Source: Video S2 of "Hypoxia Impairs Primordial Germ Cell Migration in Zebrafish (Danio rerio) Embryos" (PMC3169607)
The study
The authors expose zebrafish embryos to normal or low oxygen, follow the primordial germ cells (PGCs, the precursors of eggs and sperm) on their way to the future gonad, and test whether insulin-like growth factor signalling is involved.

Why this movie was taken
It is the hypoxia-condition partner of a control movie (Video S1, marker mRNA alone). Filming under real low oxygen was technically difficult, so this embryo was injected with HIF-1α mRNA, a master regulator of the hypoxia response, although the title card says "hypoxia exposed embryo". It was co-injected with GFP-nos1 3′UTR mRNA, which is specifically stabilised in PGCs, so green marks PGCs; more diffuse green may also be seen elsewhere. Single-panel fluorescence time-lapse after a title card, spinning disk confocal microscope, one image every 5 min; the text gives the filming period as the start of gastrulation to prim-5 stage (24 hpf), but the exact span of this file is unsure. No clock or scale bar is seen in the frames supplied. Red arrows are added by the authors.

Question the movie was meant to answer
Where are the PGCs over time, and how do they move, in an embryo with raised HIF-1α?

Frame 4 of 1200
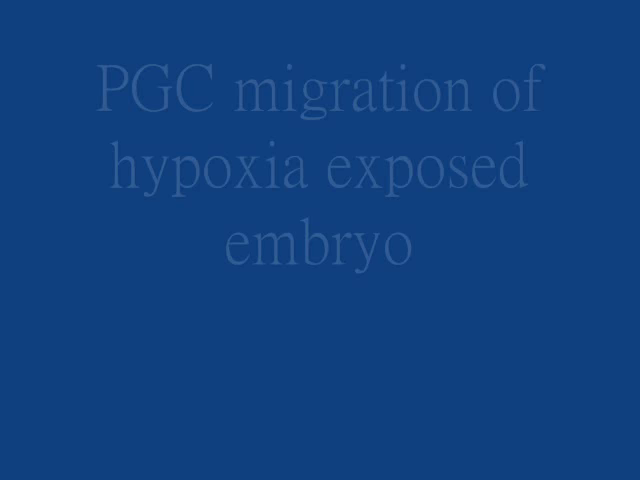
Zebrafish primordial germ cells (PGCs) form far from the gonad and must travel to it through a moving embryo. From other work, they inherit maternal germ plasm, start as four clusters, and become motile around the onset of gastrulation. They crawl with pressure-driven blebs, and their Cxcr4b receptor reads gradients of the chemokine Cxcl12a secreted by somatic cells, while Cxcr7b on somatic cells removes excess ligand. By about 24 hpf they normally gather in two bilateral groups near the anterior end of the yolk extension. Gastrulation also carries them passively, so displacement alone does not prove active migration.

The GFP-nos1 3′UTR reporter follows them because somatic cells clear this transcript, largely through miR-430, whereas PGC proteins such as Dnd protect it. Early somatic GFP may therefore linger as a diffuse background.

The experiment asks whether raised HIF-1α alters this journey, perhaps by changing IGF signalling, guidance cues, motility or survival, or by delaying the whole embryo. Because HIF-1α mRNA stands in for low oxygen, it tests one arm of the hypoxia response, without the energy shortage itself.

Only the title card is showing, so no cell is visible yet and the PGCs' starting state is unknown.

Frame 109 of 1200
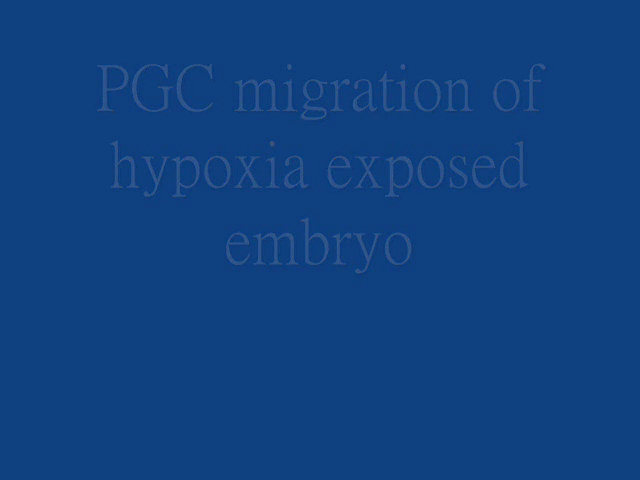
The embryo has not appeared yet: only the title card has been on show over this interval, and it is now fading out, so nothing can be said about where the PGCs are or how they behave. These frames are also not developmental time, because the 5-minute sampling applies only to the recording itself.

One point will matter once cells appear. In normal oxygen, prolyl hydroxylases tag HIF-1α protein for destruction through the VHL ubiquitin ligase, as known from other work. Injected mRNA therefore raises HIF-1α activity only if translation outpaces that disposal, unless a stabilised form was used, which the background does not say. The injected message should also reach somatic cells as well as PGCs, so any migration defect could arise in the germ cells themselves or in the tissues that guide them.

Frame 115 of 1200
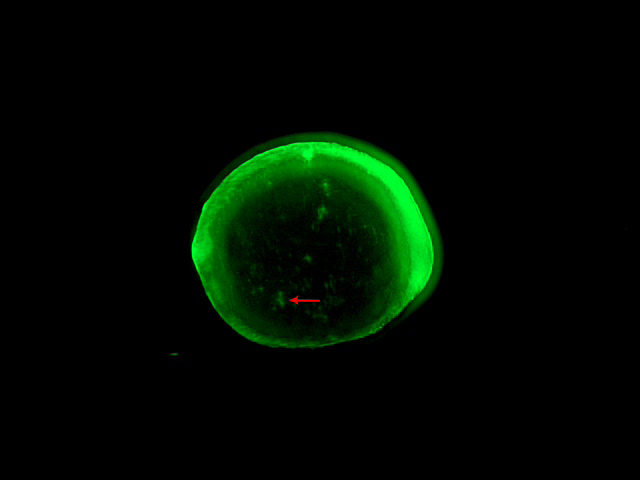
The embryo is now visible, with tissue that appears to wrap much or all of the yolk, and its putative PGCs are not gathered in one place. The authors' arrow picks out a small, faint GFP group lying over the dark yolk, and a few similar patches sit well away from it. Many finer flecks are too small or ill-defined to call germ cells.

The embryonic tissue still carries strong GFP, brightest along one thickened flank that may be the forming body axis. GFP protein probably outlasts its cleared mRNA there, though the rim also looks bright because tissue is seen edge-on. This background could hide PGCs within the axis, so the visible patches are not a full count.

Thickened tissue around the yolk suggests late gastrulation or early segmentation, but an end-on view of a younger embryo remains possible. Scattered PGCs are normal during migration, so this starting pattern alone shows no HIF-1α effect, and one image cannot show movement.

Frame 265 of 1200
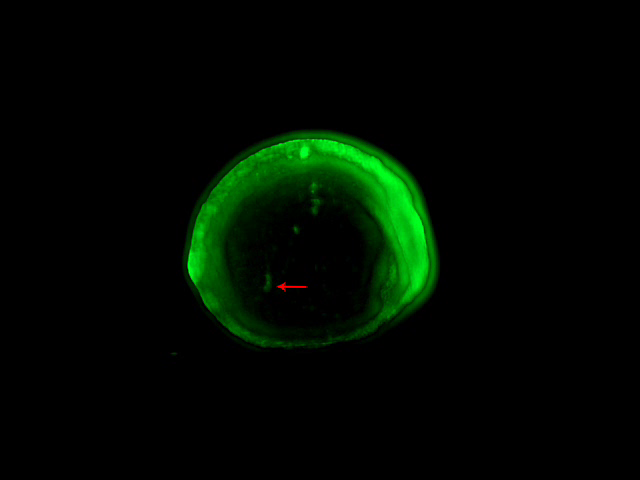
The putative PGCs persist as separate groups and most of them shift toward the dorsal rim while the embryo reshapes around them. The arrowed group draws out from a loose patch into a narrow streak and moves dorsally and toward the thinner flank, about three-quarters as far as the small patch, so it is not left standing. The small patch closes on the two patches nearer the compact bright spot in the rim, which themselves come closer together and line up. The rim stays nearly still, so this is not simple whole-embryo drift. Fine flecks over the yolk step in the same direction, though less far, so tissue convergence or a slight roll probably carries the PGCs in part, as in other zebrafish embryos; active crawling may add the rest, but blebs are not resolved. One early image almost repeats the opening arrangement, probably shown out of order, so that brief reversal is not PGC behaviour.

Along the thickened flank, tissue boundaries sharpen and a bulge emerges at one end, supporting axis formation, with the bulge perhaps a developing head or tail bud. Morphogenesis is therefore continuing despite the HIF-1α injection. Most finer flecks fade while the larger patches remain, as expected if residual somatic GFP is lost, though a focus shift could contribute. The arrowed group remains apart, but this is not yet evidence of mismigration.

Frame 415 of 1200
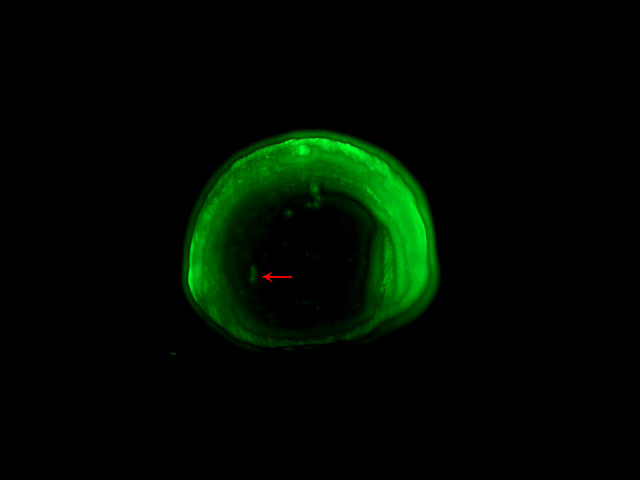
The PGC groups keep shifting slowly within an embryo whose outline barely moves, but they do not converge. The arrowed group drifts steadily toward the thinner flank, opposite the thickened one, and ends slightly farther from the other groups. The small patch also moves, mainly toward the rim, yet its gap to the paired patches no longer closes, so its earlier approach has stalled. The pair hardly travels, though its lower part rearranges sideways.

A briefly sharper view resolves the arrowed streak and the pair into small rounded spots, probably individual PGCs or tight clumps. The earlier "narrow streak" may therefore be several blurred cells rather than a group stretched by tissue.

The slow, partly similar drift of the two moving groups fits transport by spreading tissue, but local crawling remains possible. Meanwhile the thickened flank's layers and inner edge become clearer, consistent with continuing axis morphogenesis. Continued separation is compatible with impaired guidance by HIF-1α, but also with normal, unfinished migration.

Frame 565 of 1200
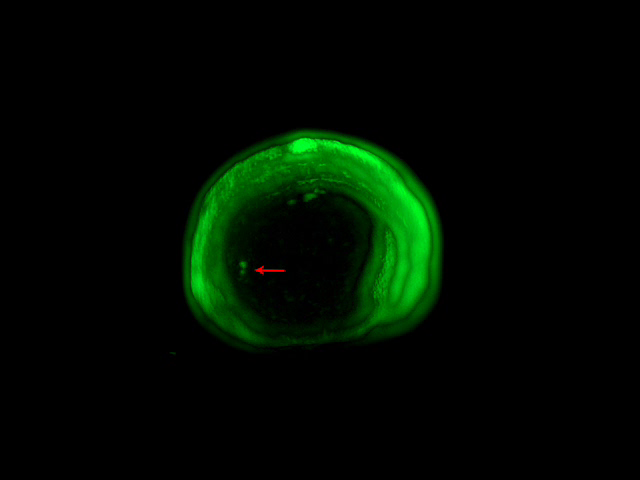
The PGCs near the rim are gathering, while the arrowed group stays isolated. The paired patches, stacked one above the other earlier, gradually collapse into a compact cluster lying along the inner edge of the embryonic tissue. The small patch moves toward the rim and its gap to this cluster shrinks, so the stall noted earlier was temporary. Because the cells rearrange relative to one another, uniform drift cannot explain this. Active crawling toward local Cxcl12a is plausible, but converging tissue could also squeeze them together.

The arrowed group resolves into about two or three rounded spots, supporting separate cells rather than a stretched streak. It continues slowly toward the thinner flank, so it is not joining the others.

The thickened flank becomes more layered and bulges over the yolk, as expected of continuing axis, perhaps head, formation. The compact spot in the rim grows brighter and larger; it could be a PGC cluster or dense somatic tissue. Local gathering shows that raised HIF-1α has not abolished PGC assembly, though it may still impair guidance of the outlying cells.

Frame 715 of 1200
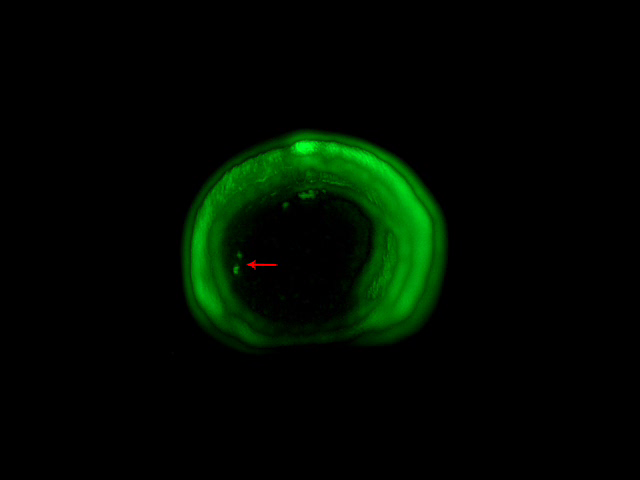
The arrowed PGCs now loosen their own association instead of joining the others. After first drawing tightly together, they separate into a brighter cell or clump and a fainter one, and the gap roughly doubles as both keep edging toward the thinner flank. Tissue flow could carry them as a pair, but their unequal displacements mean uniform drift cannot be the whole story. Independent crawling or local tissue stretching is plausible, with no sign of an attractant drawing them to the main cluster.

The PGCs near the rim remain a compact cluster and rearrange only slightly, as expected of cells that have settled or are held by neighbouring tissue. The small patch stays outside it and the gap widens slightly, so its earlier approach has not led to joining.

The thickened flank bulges further outward, so morphogenesis continues. The compact rim spot shrinks slightly, so its earlier enlargement was not sustained and is weak evidence of PGC accumulation. Persistent outliers fit disturbed guidance under raised HIF-1α, but delay remains possible.

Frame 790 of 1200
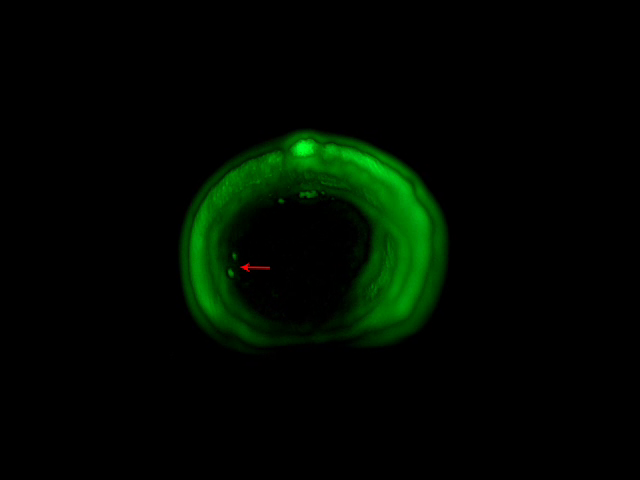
The PGCs split into a settled cluster and outliers that still move but do not join it. The cluster stays beside the inner edge of the tissue and only flattens into a row of spots. The small patch first moves toward the rim, then turns sideways, away from the cluster, as if following a different local cue or tissue flow.

The two arrowed cells or clumps first draw slightly closer, then part again while moving toward the thinner flank. The brighter one elongates and later rounds up, which fits a motile cell, though tissue strain or two overlapping cells could look the same.

Grooves now set off the compact rim spot as a rounded mass, favouring organised somatic tissue over PGCs. It lies in the dorsal rim directly above the main cluster. The control embryo, filmed from the side, likewise gathers its PGCs beneath the dorsal rim between a thick head end and a thinner tail end. The mass is therefore probably GFP-rich dorsal trunk tissue, with the body axis running along the rim. The arrowed PGCs then lie far posterior to the cluster, consistent with disturbed guidance or delay but not proving either.

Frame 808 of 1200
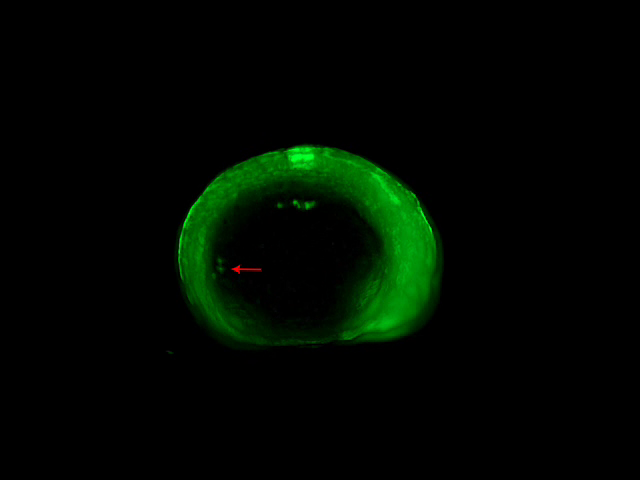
The PGCs still occupy two separate sites, but this interval cannot tell us how fast they moved. The whole embryo changes outline and texture within a single recorded step, far more abruptly than in its earlier slow morphogenesis, so a new focal plane, a shift in position or a gap in recording probably intervenes.

Beside the inner edge of the embryonic tissue, the main cluster resolves into at least two clumps, and the small patch now lies level with them and closer. It may have rejoined them, although a changed view could also align them. The arrowed group appears as three faint spots hugging the opposite flank. This supports about three cells there; a third could have been hidden before, so division need not be invoked, and dimming need not mean cell loss.

The rim mass now looks like a sharp-edged, partitioned block within a continuous band, as expected of trunk tissue on an axis running along the rim. The arrowed PGCs remain posterior outliers, compatible with misguidance under raised HIF-1α.

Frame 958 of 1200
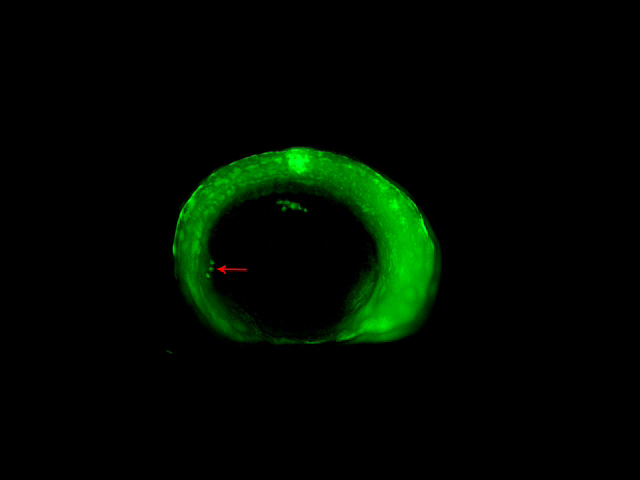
The main PGC cluster is consolidating, while the arrowed PGCs stay stranded far along the body. The gap between the cluster and the small patch shrinks stepwise, before the view brightens near the end, and the two merge into a chain of small rounded spots beneath the trunk. The joining is genuine, but it is not the patch alone that travels: the near edge of the cluster extends tailward while the patch nearly holds its place, and the overlying trunk itself slides slightly tailward. Short-range crawling by either set toward shared Cxcl12a could explain this, though compaction of surrounding tissue could contribute.

About three arrowed PGCs edge closer to the thinner flank and end lined along its inner border. Their temporary dimming was not cell loss, because separate spots reappear when the embryo is brighter.

Repeated blocks along the upper trunk and scalloping of its inner edge now suggest somites, placing this embryo in segmentation. The thickened flank is then probably the head, which supports calling the arrowed cells posterior outliers. Persistent survival without joining favours misguidance or delay over death, but this movie alone cannot assign it to HIF-1α.

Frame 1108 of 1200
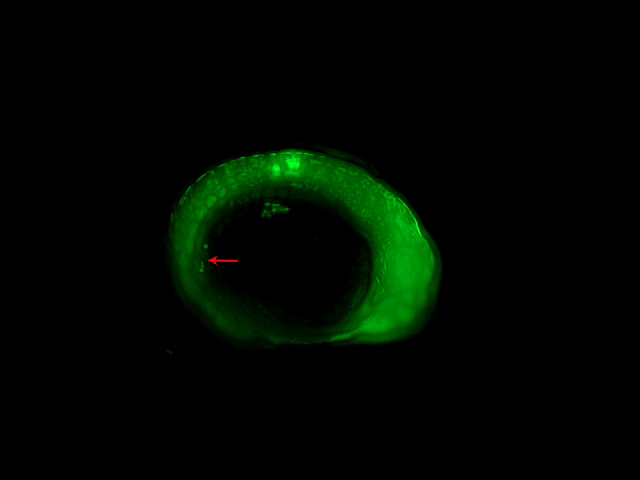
The outlying PGCs are alive and moving independently of one another, while the main cluster slides tailward, toward them. The leading outlier advances steadily along the trunk's inner border, covering about 6% of the embryo's length. The middle cell begins beside it, then drops back to sit with the rear cell, which advances only near the end. Their order need not change, and the separation continues smoothly through the changes in view. Unequal and briefly opposite movements along one border favour crawling, perhaps up a residual Cxcl12a gradient, although axis extension could also carry the cells. This makes "stranded" too strong: late, incomplete migration remains possible.

The main PGCs stay together, reshuffle from a chain into a wedge, and shift tailward by about 6% of the embryo's length, roughly two to three times as far as the trunk above. Movement of the whole group beneath the trunk is likely, though part coincides with refocusing. The control cluster also shifts tailward once assembled, so this need not be a HIF-1α effect.

The bright trunk mass resolves into two parts whose gap widens slightly, probably GFP-rich somatic tissue, although deep PGCs cannot be excluded. Somatic GFP dims in one step, back to its level before a similarly sudden brightening, so this reports changed exposure or focus, not protein decay.

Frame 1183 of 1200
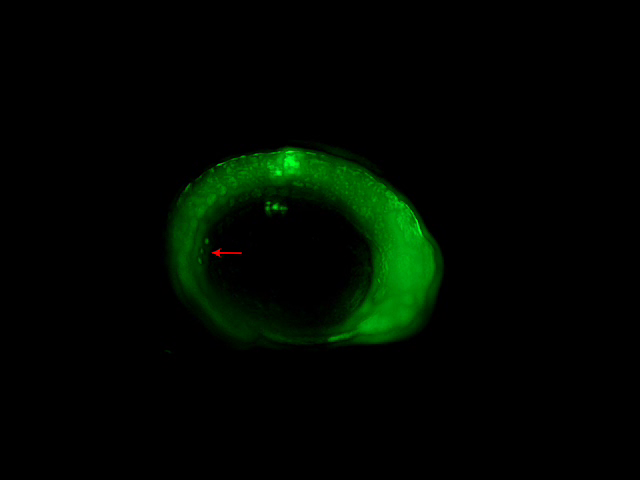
The outlying PGCs keep travelling along the trunk toward the main cluster, and active crawling now looks more likely. All three shift the same way, but unequally: the middle cell leaves its rear partner and closes on the slower leader, turning a single cell plus pair into a nearly even row. Nearby somite blocks barely move, so the axis extension I suggested earlier is a weaker explanation, although a deeper tissue layer could still carry them. The leader hardly narrows its gap to the cluster, so weak guidance or a late start would both fit.

The main PGCs pull together from a loose wedge into a tighter clump without leaving their place beside the trunk, as expected at a Cxcl12a-rich target.

The two bright trunk parts approach again and look subdivided, so their earlier separation was not sustained; mosaic somatic GFP remains likely. Raised HIF-1α permits survival, movement and clustering here, but gathering remains incomplete. Proving misguidance needs stage-matched controls.

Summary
PGCs, marked by GFP-nos1 3′UTR, reach the gonad by crawling toward somatic Cxcl12a, as known from other work, while embryonic tissue movements also carry them. I give times as movie frames. The file holds about 59 recorded images, each shown for about 19 frames, so 5-minute sampling would give about 5 hours; the abrupt change between 790 and 808 may hide a gap.

When the embryo appears (frame 115), its PGCs lie in separate patches over the yolk. All then shift, mostly toward the dorsal rim. One set gathers beside the inner edge of the embryonic tissue by 565. A small neighbouring patch approaches, stalls, wanders, and merges with it between 808 and 958, largely because the cluster extends toward it. The arrowed cells also move toward the thinner flank, the future posterior trunk, and show about three spots by 808. They then line the trunk's inner border and move toward the main cluster, which itself slides tailward between 958 and 1108, but they remain separate at 1183.

Meanwhile somite-like blocks and a probable head appear, so body formation continues. The PGCs therefore persist, move and partly assemble in this HIF-1α-injected embryo.

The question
The movie answers partly. It shows where the visible PGCs are: a main cluster beneath the trunk and a smaller posterior outlying group. Their movement is uneven: the main group gathers and later shifts tailward as a unit, while the arrowed cells first move away, then along the trunk border. Unequal, briefly opposite displacements from 958 to 1183 suggest crawling, but blebs are unresolved and tissue transport is not excluded.

The control movie shows the same side-on layout. It also begins with a few PGCs behind the main group, but these start closer, and the last visible one ends within about a tenth of the embryo's length of the cluster. Here the three outliers still trail by about a quarter to a third. Incomplete gathering is therefore greater than in this control, as disturbed guidance or delay would predict. Its cause is not shown: these are single embryos of differing starting arrangement and not exactly matched stage, and real low oxygen was not applied. PGCs hidden in bright tissue or on the other side could be missed.

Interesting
First, the nearby patch joins the cluster (808–958), whereas the distant group does not; in the control, trailing cells that start close draw in too. Attraction may be effective only over short range, or the distant cells may be late. A general delay is plausible, since the hypoxia-inducible IGF inhibitor IGFBP-1 slows somite formation when overexpressed [PMC2518108], but IGF signalling is not reported here. Map *cxcl12a* in somite-matched embryos and film the outliers longer.

Second, the outliers follow the trunk border toward the cluster (958–1183) with changing spacing, while the cluster slides tailward farther than the trunk above it. The control cluster also shifts tailward, so this is probably normal relocation toward the gonad site. The border may guide or confine the outliers. I am moderately confident about their independent movement, less so about guidance. Track PGC membranes alongside labelled somatic nuclei, with and without Cxcr4b function.

Third, a bright block stays in the dorsal trunk above the main cluster from the start and later looks partitioned (808–1183). It could be somatic cells with uneven mRNA inheritance or slow reporter clearance, or perhaps deep PGCs. Mosaic somatic GFP is my tentative favourite. Vasa staining with optical sections would identify the cells; a co-injected reporter with a control 3′UTR would separate inheritance from clearance.

